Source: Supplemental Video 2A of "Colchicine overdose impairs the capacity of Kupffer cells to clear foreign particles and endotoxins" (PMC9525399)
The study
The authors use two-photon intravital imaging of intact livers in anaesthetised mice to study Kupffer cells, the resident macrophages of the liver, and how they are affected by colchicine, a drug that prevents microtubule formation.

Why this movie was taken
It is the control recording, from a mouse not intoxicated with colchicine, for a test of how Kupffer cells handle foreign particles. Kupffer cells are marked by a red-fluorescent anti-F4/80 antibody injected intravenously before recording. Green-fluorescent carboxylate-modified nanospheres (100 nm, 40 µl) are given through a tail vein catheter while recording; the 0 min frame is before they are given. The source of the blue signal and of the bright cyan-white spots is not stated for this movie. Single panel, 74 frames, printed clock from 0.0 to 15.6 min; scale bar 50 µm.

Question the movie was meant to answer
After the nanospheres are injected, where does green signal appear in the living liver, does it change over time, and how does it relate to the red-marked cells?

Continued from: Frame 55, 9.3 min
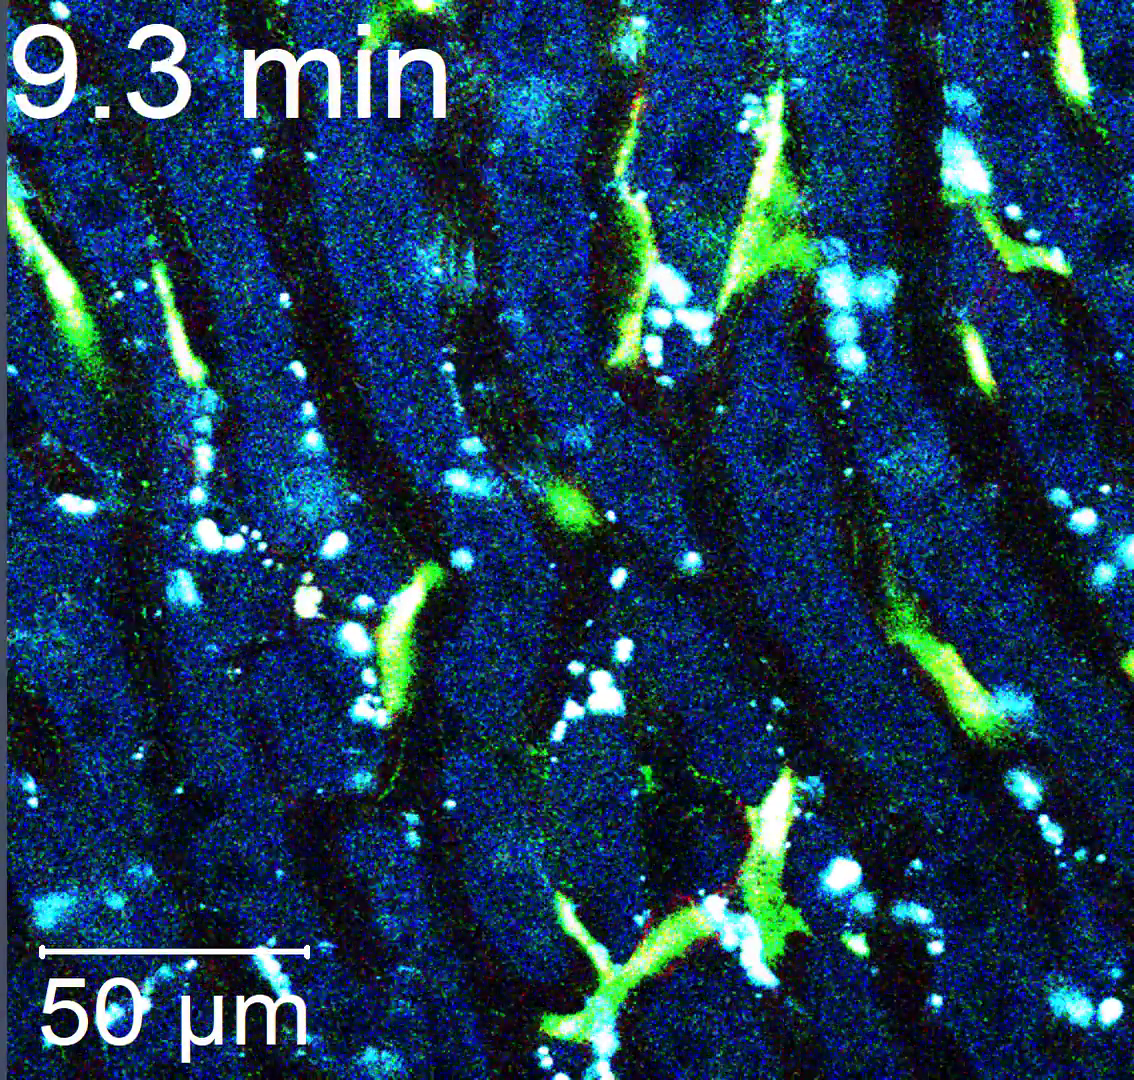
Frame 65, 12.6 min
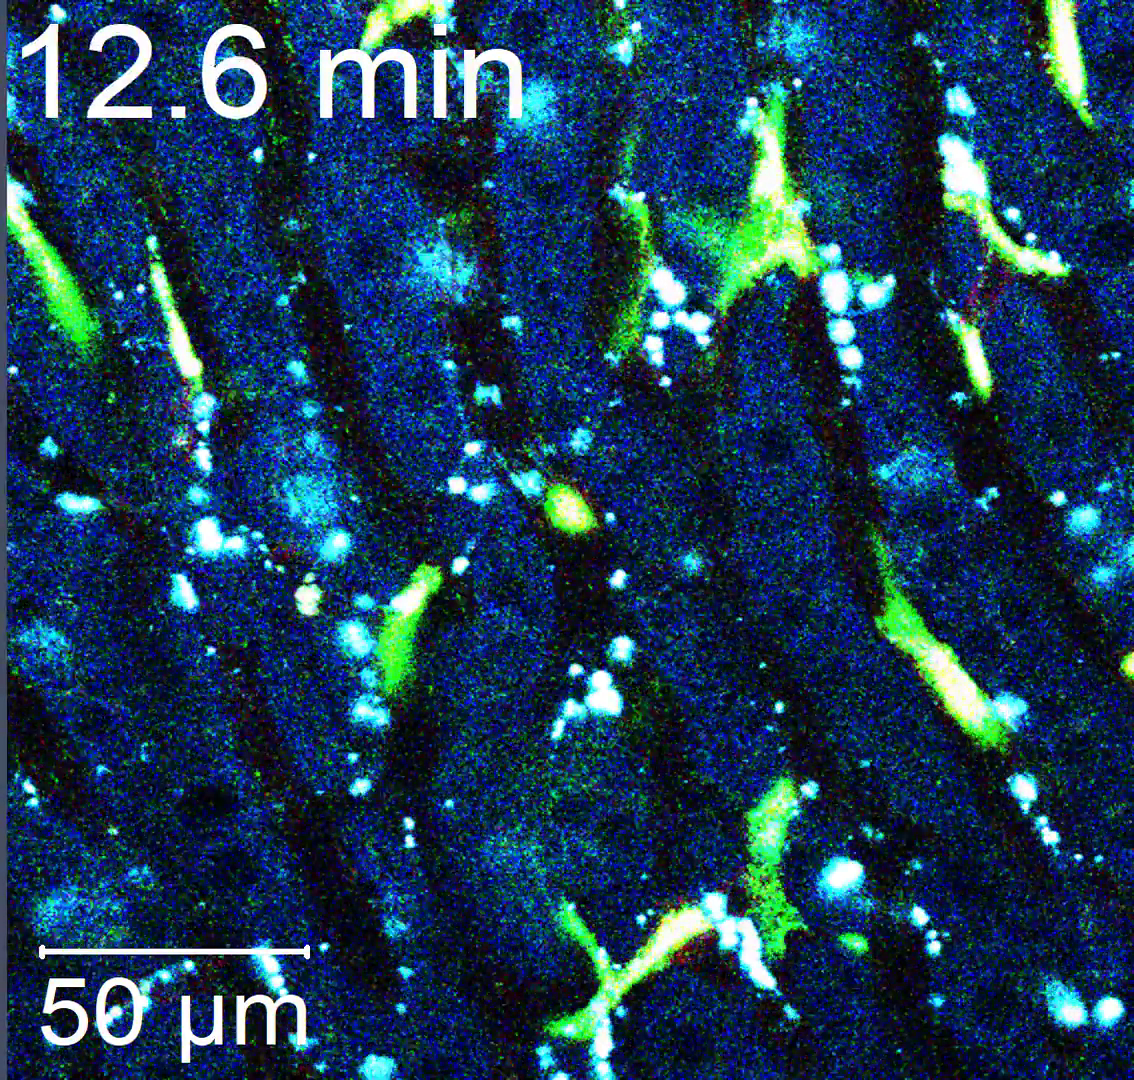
The Kupffer cells keep holding their nanosphere load. Nothing here suggests wholesale release, transfer to hepatocytes or a fresh wave from blood, and the lumens carry fewer specks than at 9.3 min. Most apparent gains and losses probably come from changes in focal depth, one gradual since about 9.3 min and one abrupt at 12.6 min. The strip beside the upper fork cell fades over several minutes while that fork cell gains a side extension. The upright arm of the lower branched cell instead dims mainly in the last moment, together with the fine thread near its tip, which was still visible as a short stretch at 12.0 min. Loss of focus explains both better than release or detachment.

The changing depth helps identify the compact patch at the central fork. F4/80 rises in it from about 11 min and along part of its edge. Some of that is the brightest beads spilling into the F4/80 channel, but the rise remains where bead signal is only moderate, so the patch is more likely a Kupffer cell cut near its margin earlier than endothelial uptake. An F4/80-rich strand with few beads, only faint before, now links two neighbouring bodies beyond the upper fork, perhaps one cell whose thin process holds little cargo.

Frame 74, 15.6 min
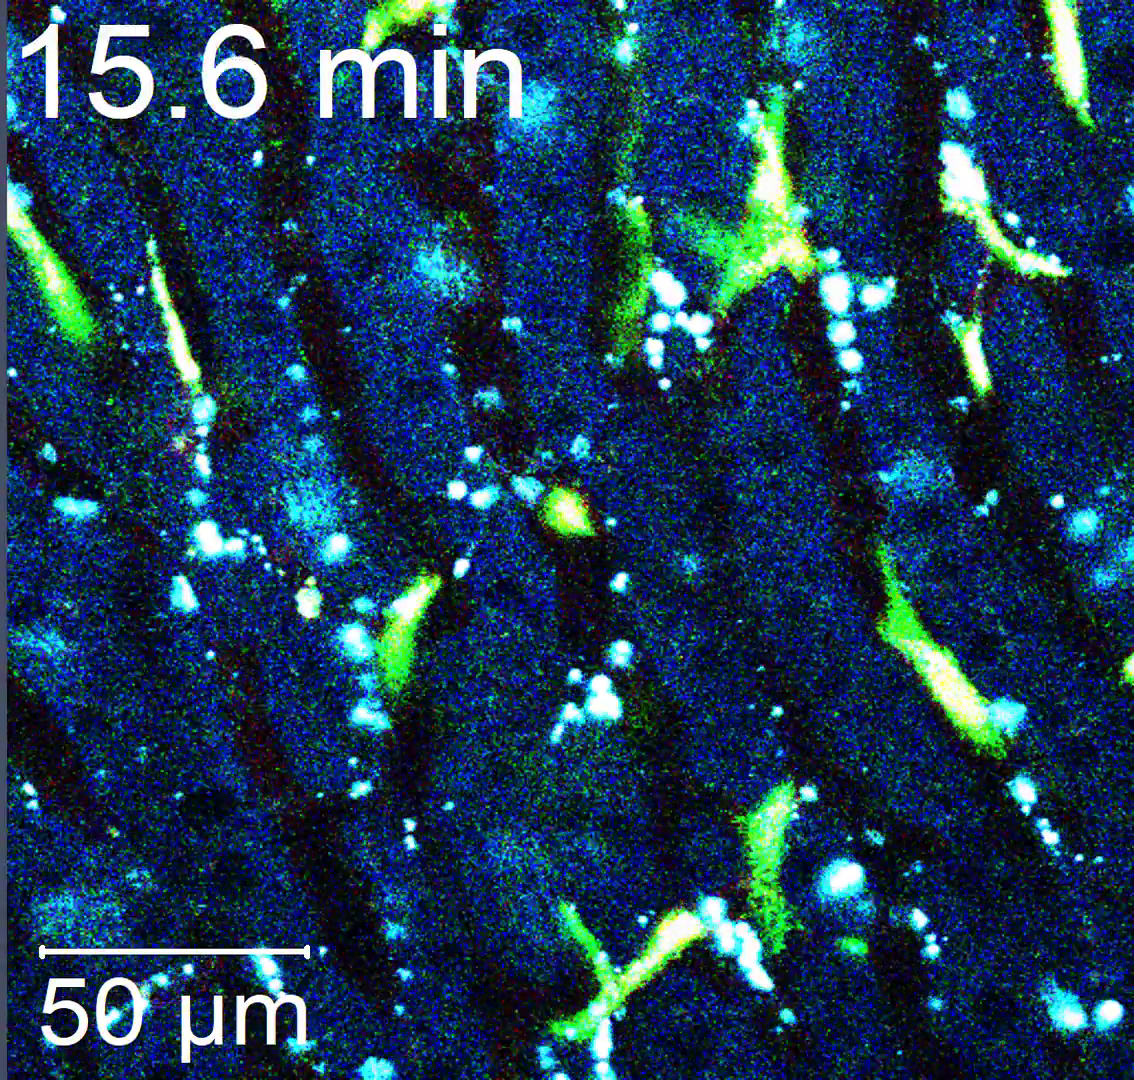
The Kupffer cells hold the nanospheres they captured, and the system ends in a near-steady state. No cell visibly releases its load and hepatocytes show no clear gain. Specks in the open sinusoid lumens are now few, a quarter or less of their number at the 5 to 6 min peak, so most of the circulating supply to these vessels is probably gone. A faint diffuse lumen signal stays above the pre-injection level; it could be single beads still in blood, slight endothelial uptake or blur from tissue at a new depth.

The strip beside the upper fork cell regains signal by 13.3 to 13.6 min while the fork cell's side extension weakens, then both partly reverse. The fine thread by the lower branched cell reappears at 13.0 to 13.6 min, and that cell's upright arm recovers and then dims again at the end. This fits tissue moving back and forth through focus rather than release and recapture.

The compact patch at the central fork keeps F4/80 within it and at its edge, strengthening its identification as a Kupffer cell. The F4/80-rich strand between the two neighbouring bodies persists, still carrying few beads. By now much of the load is probably inside vesicles, where intact microtubules would support sorting toward lysosomes, but this movie shows retention, not that transport.

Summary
In this living liver, Kupffer cells sit along the sinusoid walls and at forks, where they can remove particles from passing blood. Until about 0.4 min the lumens carry no nanospheres above noise. Beads arrive between 0.4 and 0.5 min, and spots are held on F4/80-marked cells within seconds, starting at a lumen-facing tip. From about 0.7 to 1.0 min large clumps sweep past; some stick to Kupffer cells and stay, others lodge and later leave. By 4.0 min the separate spots have largely merged into a dense load; slower-loading thin cells catch up by about 6.0 min, while fine specks in the blood peak. The bead-filled area is about half its 6.0 min value at 1.3 min and three quarters at 4.0 min, then changes little. To 15.6 min the cells hold their load while lumen specks become few, and later brightness changes mostly fit back-and-forth focus shifts. From other work, class A scavenger receptors let macrophages take up carboxylated nanotubes (PMC7761752), so they probably bind these beads too; internalised beads would travel along microtubules toward lysosomes. The movie shows capture and retention, but does not resolve internalisation or transport.

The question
Nanosphere signal appears first in sinusoidal blood, then on Kupffer cells, where it accumulates and stays. The 0.0 min frame gives the bead-free baseline, 0.7 min shows first captures, 1.3 min shows arrested clumps, 4.0 min shows beads covering about 70% of the area F4/80 marked before injection, and 9.3 and 15.6 min show retention with progressively fewer lumen specks. Hepatocytes show no clear gain. The movie answers where and when clearly. It answers the relation to marked cells mostly: the brightest beads spill into the F4/80 channel, so the pre-injection outlines are the best reference, and the central-fork patch gained clear F4/80 only late. Minor uptake by endothelium cannot be excluded, since a faint diffuse lumen signal remains and sinusoidal endothelium clears most virus-like particles of about 140 nm (PMC5256111). It cannot separate surface from internal beads, and without the colchicine recording it says nothing about the drug's effect.

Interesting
1. Neighbouring Kupffer cells load at different rates: the thin cells near the upper fork lag behind others. Local flow or receptor levels may differ, though focal depth could contribute. Confidence is moderate. Volumetric imaging with flow tracking and receptor staining would test this.

2. Bead-filled areas become broader than the F4/80 outlines at 0.0 min, notably in the fork cell and lower branched cell. The cells may spread during uptake, or the antibody may mark only part of them; focus and detector saturation could also widen the signal. Confidence is low. A genetic membrane reporter in Kupffer cells, imaged in three dimensions at unsaturated settings, would separate these.

3. Several-micrometre clumps lodge, linger and break up, as in the central sinusoid from 4.3 to 5.6 min, and fine specks in the blood peak at about the same time, minutes after the large clumps passed. The clumps may be bead aggregates or beads carried by platelets or leukocytes, and the specks may be fragments of them or later-arriving beads. The transience and the late rise are clear, but the identities are guesses. Co-labelling blood cells and sizing beads in plasma would help.

